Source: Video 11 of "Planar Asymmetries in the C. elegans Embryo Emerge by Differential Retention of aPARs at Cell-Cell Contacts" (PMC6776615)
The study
The authors film living C. elegans embryos with fluorescently tagged polarity proteins, myosin and signalling components, and measure these proteins at cell-cell contacts and at the apical cortex during early body axis formation.

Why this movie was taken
It follows the polarity protein PAR-3 into stages later than those in most of the paper's movies. It shows one wild-type embryo expressing PAR-3::GFP (single channel, grey; brighter means more PAR-3), seen from the left side, starting at the 12-cell stage and ending shortly before the cell called C divides. Spinning disk confocal; for this stage the methods give 26 z-sections 1 µm apart, one stack per minute. The printed clock runs from 00:00:00 to 00:50:00 (51 frames, read as h:min:s). Single panel, scale bar 5 µm. The label "C-P3 contact" names the boundary between cells C and P3, but no arrow marks it in the first or last frame. Embryo axes are not labelled in these frames.

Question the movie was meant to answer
Where is PAR-3 in the cells and at their contacts, including the C-P3 contact, and does this change over time?

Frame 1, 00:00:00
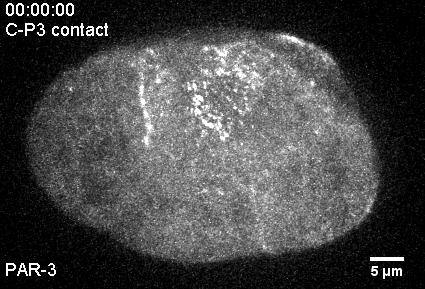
The embryo looks younger than the 12-cell stage named for this movie. Four large AB cells surround a posterior cell that shows no cleft, so this is probably P2, not yet divided into C and P3, with EMS or its daughters lying ventrally. If so, no C-P3 contact exists yet. PAR-3 is a cortical scaffold that works with PAR-6 and the kinase PKC-3. In other work on early blastomeres, the RhoGAP PAC-1 acts at cell contacts to keep PAR-6 and PKC-3 on the contact-free apical surface (PMC13015541). The movie tests how far PAR-3 follows that rule.

PAR-3 is already unevenly distributed. The contact between a central AB cell, probably ABpl, and the posterior cell carries a sharp, nearly continuous PAR-3 line, so this contact has not been cleared. ABpl also bears a patch of coarse clusters, probably its apical cortex seen face on, and another AB cell has PAR-3 along its dorsal outer edge. A faint, broken band further forward probably separates ABpl from an anterior sister. The posterior cell's signal is diffuse, consistent with a cytoplasmic pool.

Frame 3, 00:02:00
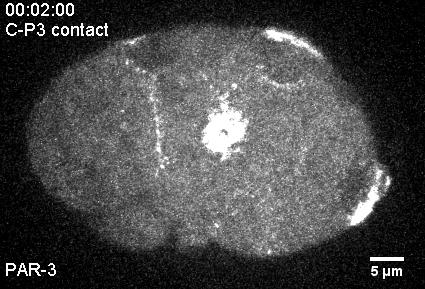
Several AB cells are concentrating PAR-3 on their free surfaces within a minute or two. ABpl's scattered clusters merge by 00:01:00 into a dense patch with a small PAR-3-poor centre, and by 00:02:00 the patch has shrunk from about 67 to 48 µm². Its inward gathering suggests that apical actomyosin flow is carrying clusters together, as in other early blastomeres, although myosin is not visible here. The patch also brightens strongly, so PAR-3 recruitment or cluster growth may contribute; a focus change could exaggerate this.

PAR-3 caps strengthen on a dorsal AB cell and at the anterior end. This near-synchrony fits the AB cells sharing a cell-cycle phase, probably interphase soon after their birth.

The ABpl-P2 contact keeps its PAR-3 line, now thinner and more punctate, and a weaker curved line borders the dorsal cell internally. Ventral clefts deepen and outline a small PAR-3-poor lobe beside P2, probably E forming or rounding after EMS division. P2 itself stays diffuse, without an apical cap.

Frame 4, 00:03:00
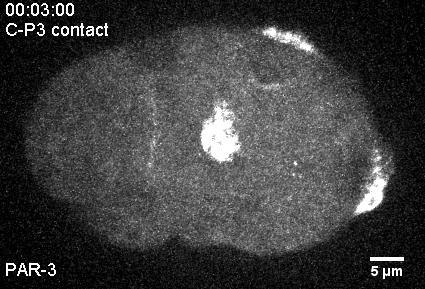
The AB cells' apical PAR-3 domains are still compacting, while the contact pools weaken. In ABpl, clusters close over the PAR-3-poor centre and pack into one dense mass of about 42 µm² with a tail toward the dorsal side, as continued inward cortical flow would produce. The anterior cap gathers into a thick wedge at its ventral end and breaks into puncta at its other end. That could be flow along the cortex, a shrinking free surface, or the surface tilting so that more of it is seen face on. The dorsal cap becomes shorter and clumpier.

The ABpl-P2 contact is reduced to a faint row of puncta, and the line beneath the dorsal AB cell also shortens. This fits PAR-3 leaving contacts, but the cytoplasmic signal dims by about a fifth across the whole embryo too, so focus or illumination may contribute. The ventral clefts become shallower, perhaps as the small posterior-ventral cell settles against its neighbours. P2 remains diffuse and undivided, so there is still no C-P3 contact to carry PAR-3.

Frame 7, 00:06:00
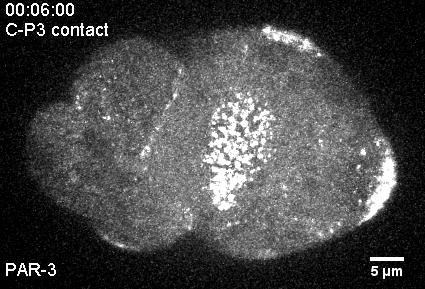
P2 divides, producing C and its smaller germline sister P3. A shallow notch marks the posterior surface at 00:04:00 and becomes a deep cleft at 00:05:00, with the large, round C dorsally and P3 at the posterior pole. The C-P3 contact therefore begins here. Neither cell has a PAR-3 cap during cleavage, but by 00:06:00 puncta appear on C, mainly on its exposed face next to the P3 cleft. This fits PAR-3 returning to the cortex as mitosis ends. No PAR-3 line marks the new C-P3 boundary yet.

Meanwhile ABpl spreads its apical PAR-3 domain, reversing the earlier compaction. Gaps open in the dense mass by 00:04:00, and the domain grows from about 42 to 111 µm² by 00:06:00 as a field of separate clusters. Probably apical tension has eased and the cortex is stretching; no myosin is visible to test this. The anterior cap spreads too, with outlying clusters, while the dorsal cap persists. A ventral posterior cell, probably E, gains a thin PAR-3 arc on its outer surface.

The former ABpl-P2 contact, now between ABpl and C, regains brighter puncta and tilts along C's rounded border, so PAR-3 was not steadily leaving it.

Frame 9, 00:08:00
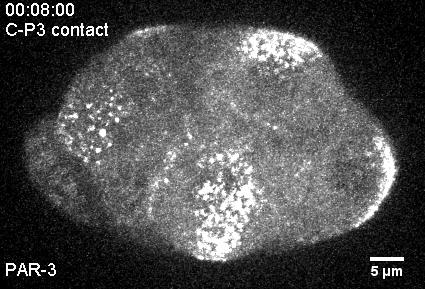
ABpl is moving ventrally, carrying its apical domain and its contact with C. The PAR-3 domain travels about 8 µm ventrally in two minutes and reaches the ventral margin, while the contact's punctate line shifts the same way. Another embryo of this study seen from the left makes the same movement during chiral morphogenesis, the cell rearrangement that sets left-right asymmetry. A roll of the whole embryo could add to it, but the anterior cap and C's clusters shift much less. By 00:08:00 the dorsal cap, previously seen edge-on, opens into a face-on field of clusters, as expected if dorsal AB cells turn into the space ABpl leaves.

C builds its own apical domain within about three minutes of its birth: faint puncta become fewer, larger, brighter clusters without shifting far. P3 stays PAR-3-poor, so the sisters differ early, perhaps because germline cells recruit less PAR-3 to their free cortex. The deep C-P3 cleft becomes shallower as the daughters press together again. The ABpl-C line turns patchy, and the young C-P3 contact has no continuous PAR-3 line.

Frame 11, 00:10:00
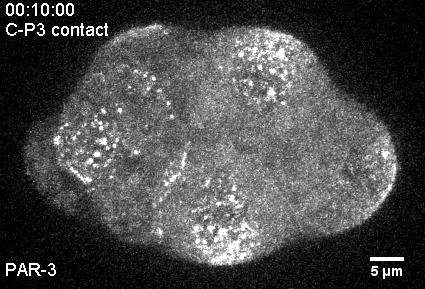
AB cells and C are now on different PAR-3 schedules, with the AB domains loosening while C builds its own. ABpl's domain, now ventral, thins from its dorsal side into small, separate clusters. The dorsal AB domain spreads and becomes sparse, and the anterior cap dims as puncta appear beside it. Stretching of the cortex and cluster disassembly probably both contribute, as these cells near mitosis. Over the same two minutes C's domain stays bright, and its edge beside P3 sharpens into a short PAR-3 line, the first hint of PAR-3 along the C-P3 boundary. C also forms an arc of puncta at its dorsal side, perhaps along a border with an AB neighbour. Bleaching alone cannot explain these opposite trends, which fit cells at different cell-cycle phases, although focus and tilt also matter.

ABpl continues ventrally by about 5 µm, while the dorsal AB domain shifts only about 1 µm, so ABpl's own movement dominates over any roll. Deepening concavities beside the anterior and dorsal lobes suggest AB cells rounding. The ABpl-C contact's faint puncta sharpen into short lines by 00:10:00, so its PAR-3 persists.

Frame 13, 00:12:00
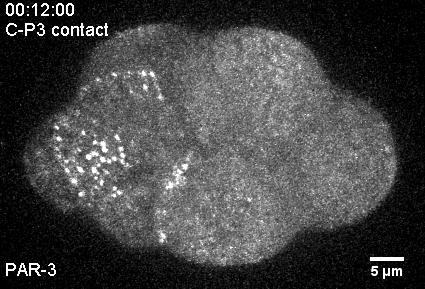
The AB cells dismantle their apical PAR-3 domains almost together, while C keeps its own. ABpl's domain and the anterior cap largely dissolve into diffuse signal by 00:11:00, and the dorsal AB domain follows by 00:12:00. This fast loss, as the lobes become rounder, fits mitotic entry. In the one-cell embryo, PLK-1 phosphorylates PAR-3 and disperses its clusters at mitosis (PMC7859328), so similar regulation is possible here. Focus or bleaching alone would not spare C's clusters.

C, born about seven minutes ago, retains bright apical clusters, as expected in interphase. Puncta line its border with PAR-3-poor P3, so PAR-3 is gathering at or beside the C-P3 contact. The arc at C's dorsal side sharpens. The central ABpl-C contact's line shortens and thickens into clusters, with another at the ventral cleft, although ABpl's apical pool has just dispersed. This contact pool is either protected from mitotic disassembly or held by C, which is not in mitosis.

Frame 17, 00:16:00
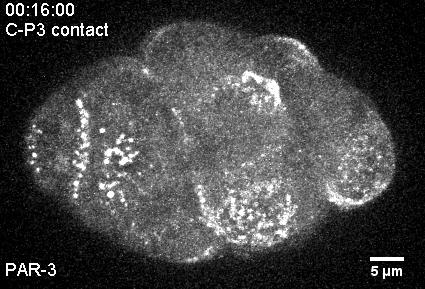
The four AB cells divide, bringing the embryo to about the 12-cell stage, and their daughters rapidly rebuild PAR-3 domains. The rounded lobes regain faint cortical PAR-3 by 00:13:00. By 00:14:00 smooth, bright arcs line their surfaces, and new borders outline smaller lobes. By 00:16:00 two domains have opened into fields of fine clusters, facing us near the central contact and at the anterior pole, the far pole from P3. Disassembly followed within minutes by reassembly supports mitotic control of PAR-3, probably through falling mitotic kinase activity at exit, although no furrow is seen closing.

C does not divide with the AB cells and keeps coarse apical clusters, as expected of a cell born only about ten minutes earlier. Its contact with P3 straightens and fills from a loose line of puncta into a dense PAR-3 row, while puncta gather on P3's polar edge. The C-P3 contact therefore accumulates PAR-3 during interphase of both cells, perhaps because contact clearance is weak there; which cell owns the row is unresolved.

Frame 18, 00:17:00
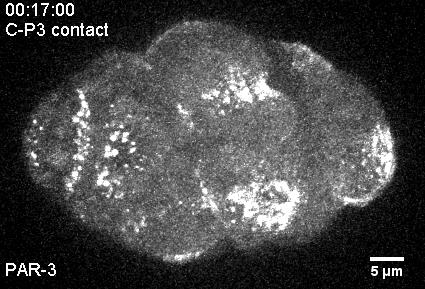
The AB-derived daughters have moved from rebuilding PAR-3 to concentrating it. In one minute, the fine clusters facing us near the central contact become coarser and brighter and pack into a smaller, dense ring around a PAR-3-poor centre, much like the ring that preceded compaction early in the movie. This suggests that apical clustering and inward flow restart after each division, though myosin is not visible. At the far pole, the scattered field gives way to a dense patch about 4 µm away at the outer edge, plausible for cortical flow but also for the lobe turning. The neighbouring domain's sharp arc is replaced by a wider cluster field, so its apical face may be tilting into view.

The presumptive C keeps roughly the same number of coarse clusters, consistent with being in a longer interphase. Its border with the terminal cell retains its PAR-3 row, while the central contact's line thins, so the likely C-P3 pool looks more stable.

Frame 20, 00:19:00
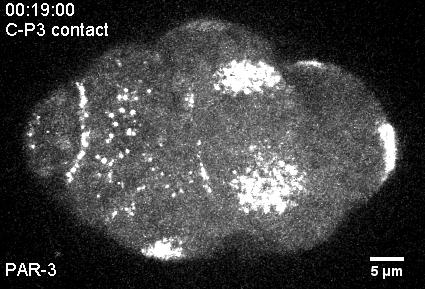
The AB-derived daughters are consolidating their apical PAR-3. Beside the central contact, clusters fill the PAR-3-poor centre of the ring. The domain dorsal to it packs into a dense oval, and the far-pole cell draws scattered clusters into one solid cap. Similar gathering in several daughters within minutes of division fits renewed cortical flow plus continued cluster growth. The far-pole cell also loses a separate PAR-3 arc as the neighbouring cleft fills in, perhaps because new adhesion clears PAR-3 there, or because that surface turned away.

A small reverse roll may contribute: the domain beside the central contact shifts about 3 µm dorsally, a thin arc at the ventral edge opens into a patch, and a patch on the dorsal side narrows to an arc. Movement of individual cells could look similar.

C instead spreads its clusters apart. Its P3 border narrows from a wide band of puncta into a thin, nearly continuous line, so contact PAR-3 is either coalescing or seen more edge-on; it is not being cleared.

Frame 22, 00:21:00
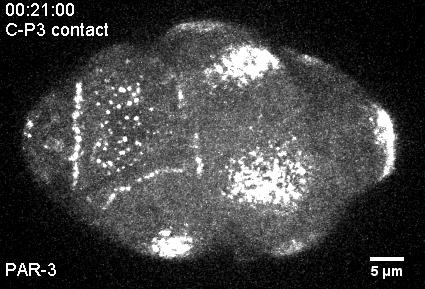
The presumptive C is collecting PAR-3 along a second border, so its likely P3 contact is not unique in holding PAR-3. Scattered puncta between C and the neighbour opposite the presumed dorsal edge join into broken segments by 00:20:00 and an almost continuous arc by 00:21:00. PAR-3 may be coalescing at maturing, junction-like edges where apical surfaces meet, although a border turning edge-on would look similar. The likely C-P3 line also straightens without dimming, perhaps under tension, while C's apical clusters stay separate and spread more evenly.

Among the AB-derived daughters, consolidation is giving way to loosening: gaps open in the domain beside the central contact, and its neighbour's solid oval frays at one edge. Clefts between lobes become shallower, suggesting cells flattening together after division. The reverse roll probably continues, as domains shift 1 to 2 µm dorsally and a new patch appears at the opposite margin. The central contact's line fills briefly, then breaks again, so I see no lasting gain.

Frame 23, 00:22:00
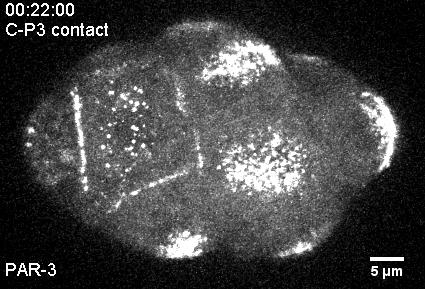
The presumptive C is drawing PAR-3 into smoother lines along its borders. At the likely P3 contact, beads merge into a thin, nearly unbroken line that straightens and tilts slightly. The arc on C's other border also straightens and fills in. Two edges sharpening together suggest PAR-3 is coalescing along edges under tension, though both could be turning edge-on. C's apical clusters become somewhat fewer, especially on the P3 side, so some could be feeding the border, but no cluster can be followed into it.

The AB-derived daughters keep loosening their domains: more gaps open in the domain beside the central contact and in its neighbour's oval, and the far-pole cap frays inward. A marginal domain instead brightens, so the cells are not in step.

The domain beside the central contact moves about 1.5 µm dorsally, while C's borders stay put or shift slightly the other way. My whole-embryo reverse roll therefore looks too simple; local cell movement must contribute.

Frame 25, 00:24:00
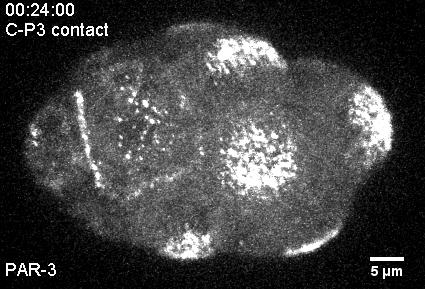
The presumptive C now keeps PAR-3 selectively at its likely P3 contact while its other borders lose it. The arc on C's second border breaks into puncta by 00:23:00 and is faint by 00:24:00, and the central contact's segments shrink to a few spots. The likely P3 line stays dense, so bleaching alone cannot explain the loss. Those borders may be clearing PAR-3 as contacts rearrange, or turning out of edge-on view. My suggestion that both of C's borders were maturing and coalescing PAR-3 together now looks wrong, at least for the second.

One end of the likely C-P3 line swings about 2 µm toward C while the other barely moves, as C's apical clusters also shift away from P3. This suggests P3 and C are changing shape against each other.

Among the AB-derived daughters, the far-pole cap opens into a broad cluster field while the nearby marginal patch thins to a smooth arc, probably because lobes tilt. The domain beside the central contact regathers slightly into coarser clumps, so its loosening was not steady.

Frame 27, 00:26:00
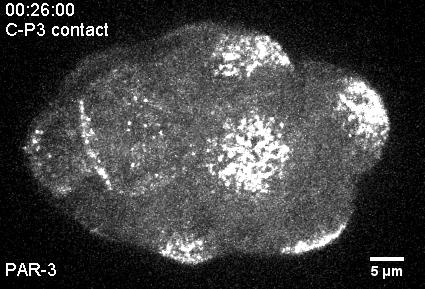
C is losing its apical PAR-3, probably on entering its own mitosis about 20 minutes after its birth. Many clusters dim by 00:25:00, and only a few small puncta remain by 00:26:00, while C takes on a smooth, rounded outline. Its second border also fades further. AB-derived domains stay bright, so bleaching is not the cause. This resembles the AB cells' disassembly at their division, although tilting of C's apical face could add to the loss.

The C-P3 contact outlasts C's apical pool but is not constant. Its line bends smoothly, then turns thinner and beaded by 00:26:00, so my "stays dense" no longer holds. Because much of the row persists as C loses its other PAR-3, P3 may own part of it, or the contact may protect it. The row's ventral end swings about 1.5 µm further toward C, as the two cells change shape against each other.

The AB domain beside the central contact packs briefly, then opens into a mesh as its dorsal neighbour splits into clumps, perhaps because apical tension is easing.

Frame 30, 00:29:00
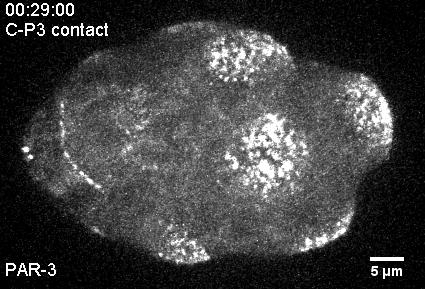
C is probably dividing, elongating along the anterior-posterior axis. Its apical puncta nearly vanish by 00:28:00, then by 00:29:00 a faint, fine-grained field returns around a rounder outline beside P3, much as PAR-3 reappeared after the AB cells' division. No furrow is seen closing. The border with P3, nearly straight before, bows toward P3: its dorsal end moves almost 3 µm, mostly in the last minute. This reverses the earlier swing toward C and fits C, or its new posterior daughter, pushing outward. The AB-derived domain beside the central contact shifts about 3 µm the other way, away from C, as elongation of C would also produce.

The P3 contact keeps its PAR-3 through this probable mitosis but thins into spaced beads. C's apical pool was lost and this row was not, so part of the row may belong to P3, or the contact may shield it. P3's polar puncta reduce to two bright spots, suggesting coalescence.

In the AB-derived cells, clusters become coarser and more separated, and the far-pole and dorsal domains also loosen, consistent with easing apical tension.

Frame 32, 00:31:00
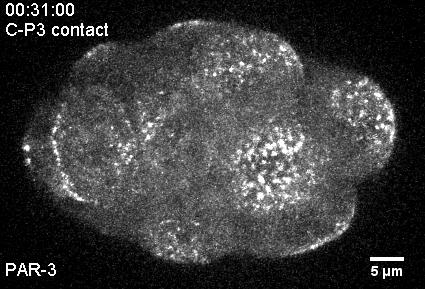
The AB-derived daughters are dispersing their apical PAR-3 again, nearly together and about 20 minutes after the previous loss. Over two minutes the dorsal domain fades to sparse puncta, the far-pole and ventral patches thin, and the domain beside the central contact spreads into separate, dimmer clusters. This looks like the loosening that preceded the last disassembly, so these cells are probably nearing their next mitosis, with stretching and cluster breakdown both possible. Easing tension alone now seems too simple an explanation.

C's territory does the opposite and now looks like two cells. A round cell, probably C's posterior daughter, sits against P3, and the faint field resolves into fewer, brighter puncta in two groups, one on this cell and one just in front of it. The groups probably mark the two daughters rebuilding PAR-3 after C's division, although a neighbour's surface could contribute to one of them.

The P3 contact, now probably with the posterior C daughter, bows further toward P3, by about 1.5 µm mid-line. Its spaced beads close into a denser row by 00:31:00, so the earlier thinning was not progressive clearance.

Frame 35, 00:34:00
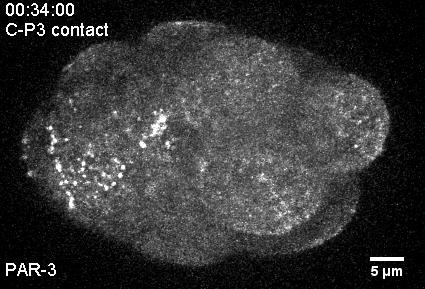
The AB-derived daughters are taking apart their apical PAR-3 again, as predicted, probably on entering their next mitosis. The ventral patch fades first, the domain beside the central contact falls from a dense field to scattered clumps by 00:33:00, and it and the dorsal domain are mostly diffuse by 00:34:00. The far-pole cell lags, keeping small puncta. The cell beside the central contact also gains a rounded edge, supporting mitotic rounding, though no furrow is visible.

The presumed C daughters meanwhile assemble PAR-3. The posterior one spreads coarser, brighter puncta toward P3, and the anterior group packs tightly by 00:34:00, as AB daughters' domains did soon after their own division. Cells that have recently left mitosis thus gain PAR-3 as their neighbours enter it, which argues for cell-specific cycle control rather than bleaching.

The P3 contact straightens by 00:32:00, so its outward bowing was transient, then its PAR-3 row breaks into coarse, separated clusters, which may reflect remodelling or tilt. P3's two polar spots become several smaller puncta, so their coalescence did not last.

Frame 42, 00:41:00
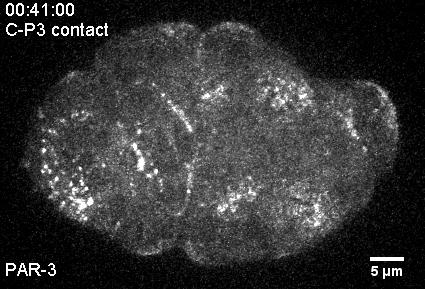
The AB descendants have probably completed another division and are rebuilding PAR-3, about 24 minutes after the previous round. Their clusters vanish by 00:36:00 as they swell into smooth, rounded lobes. Faint arcs return by 00:38:00, and by 00:41:00 there are several smaller, separate cluster domains. At the far pole, a PAR-3 line marks the inner border of a small lobe at 00:39:00, then breaks up as a cap forms on its free surface by 00:41:00. New contacts may hold PAR-3 briefly before it concentrates apically, although transfer between pools cannot be followed. Two central borders gain punctate lines too.

The presumed C daughters do not join this division, as expected if they were born only about ten minutes earlier. The posterior one packs coarse clusters toward its outer margin, probably through cortical flow or tilting, and the anterior group narrows into a row, suggesting a cell edge. The row at the P3 contact is briefly continuous near 00:36:00, then loosens into separated beads nearer the pole while P3's puncta fade. P3 may be turning from view or dividing, so this is not clear clearance.

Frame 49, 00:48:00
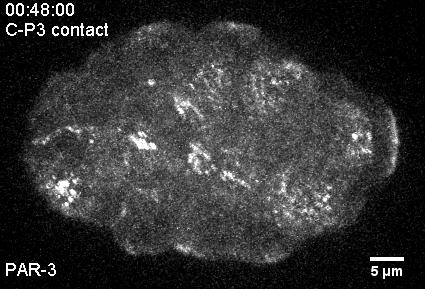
The AB-derived daughters complete another apical cycle: their PAR-3 clusters gather and brighten by about 00:43:00, spread into separate clusters by 00:47:00, then dim by 00:48:00. This repeats the loosening before the last two disassemblies, so mitosis may be approaching. At the far pole, an edge-like row opens into a patch, probably an apical face turning into view. Beside the central contact, the wide field narrows sharply in the last minute to a small ring and a row, perhaps through apical narrowing or tilt. The central contact's upper line sharpens, then broadens into clumps.

The presumed posterior C daughter loses its beads along the pole as its margin clusters pack tighter, fitting cortical flow or selective disassembly. Meanwhile scattered puncta coalesce by 00:43:00 into a line running inward from the pole, which lengthens and arches by 00:48:00. A contact is thus gaining PAR-3 late. It could join this cell to P3 or to a P3 daughter, but P3 is no longer distinct, so the link to the earlier row is lost. The anterior group rounds into a compact patch, so it is probably the other daughter's apical cortex, not the cell edge I suggested.

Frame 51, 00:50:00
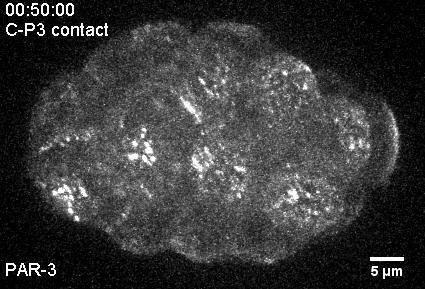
The presumed C daughters reach the end of the movie undivided, and the posterior contact beside them still holds PAR-3, though the pool fluctuates. The arched line breaks into dim puncta at 00:49:00, then returns by 00:50:00 as a straighter beaded row. PAR-3 may be reclustering as the border shifts, or the contact may be tilting through the optical sections. Either way, the late gain was not steady and lasting clearance is not evident. The posterior daughter's marginal mass loosens, with puncta along the outer edge, and the anterior daughter's patch opens into separate coarse clusters. Apical tension may be easing in both, perhaps ahead of their own divisions.

The AB-derived daughters keep their clusters, and the domain nearest the far pole gains a bright clump, so my suggestion of imminent mitosis was premature. Beside the central contact, the narrowed field widens again by 00:49:00, favouring tilt over lasting apical narrowing. The contact's upper segment sharpens into a straight line by 00:50:00, so PAR-3 at contacts is not confined to the C and P3 lineages.

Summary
PAR-3 alternates between clustered apical domains and a diffuse pool in step with each cell's division, while a smaller pool occupies selected contacts. The embryo appears to start with four AB cells and an undivided P2. From 0 to 3 min AB clusters gather into dense patches, probably by cortical flow. P2 divides at 4–5 min into C and P3. ABpl moves ventrally as C builds an apical domain (6–10 min). AB domains spread, dissolve by 11–12 min as the cells round, and return in smaller lobes by 14–16 min, near the 12-cell stage. They gather again by 19 min, loosen from about 29 min and vanish by 36 min. A third set forms by 41 min, brightens near 43 min and is sparser by 50 min.

C keeps its clusters through the first AB division, loses them at 25–28 min while rounding, and two PAR-3 groups appear in its place by 31 min, probably its daughters. AB and C divisions are inferred from rounding and new cell outlines; no furrow was seen closing. Cell movement and tilt limit tracking.

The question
PAR-3 is mainly on contact-free surfaces, as dense or scattered clusters (21, 29 min), but some contacts carry it: ABpl with P2, then C (0, 10 min), a central contact later (50 min), and C's ventral border only briefly (21 min). The C-P3 contact arises at about 5 min without a PAR-3 line. It shows a short line at 10 min, puncta at 12 min and a dense row at 14–25 min, beaded by 26 min. The row persists, thinned and bowed, through C's probable division (29 min), and is broken by 34 min. So this contact gains PAR-3 and is not cleared before C divides. An arched line at 48 min and a beaded row at 50 min involve a C daughter; their link to P3 is unproven. No arrow marks the contact. Identities come from watching P2 divide and from the mirror-image match to another left-side embryo of the study. The stated span, 12-cell stage to shortly before C divides, fits about 14–25 min better than the whole movie.

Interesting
1. AB cells lose and rebuild apical PAR-3 at about 24-minute intervals. PLK-1 disperses PAR-3 clusters in the one-cell embryo (PMC7859328) and may do so here. I am confident of the cycle, less so of its cause. Film PAR-3 with histone and membrane markers, and inhibit PLK-1 acutely.

2. C follows its own clock: born at about 5 min, it loses PAR-3 at 25–28 min, between two AB rounds, where the standard lineage places its division. I am fairly confident; a histone marker would settle it.

3. The C-P3 row outlasts C's apical and ventral-border pools during C's probable mitosis. P3 may own part of it, contact-based clearance may be weak at a germline contact, or tension may gather PAR-3 there. I am moderately sure of the difference, unsure of the cause. Mosaic labelling could show which cell owns the pool; PAC-1 and E-cadherin imaging and laser cutting could test each mechanism.

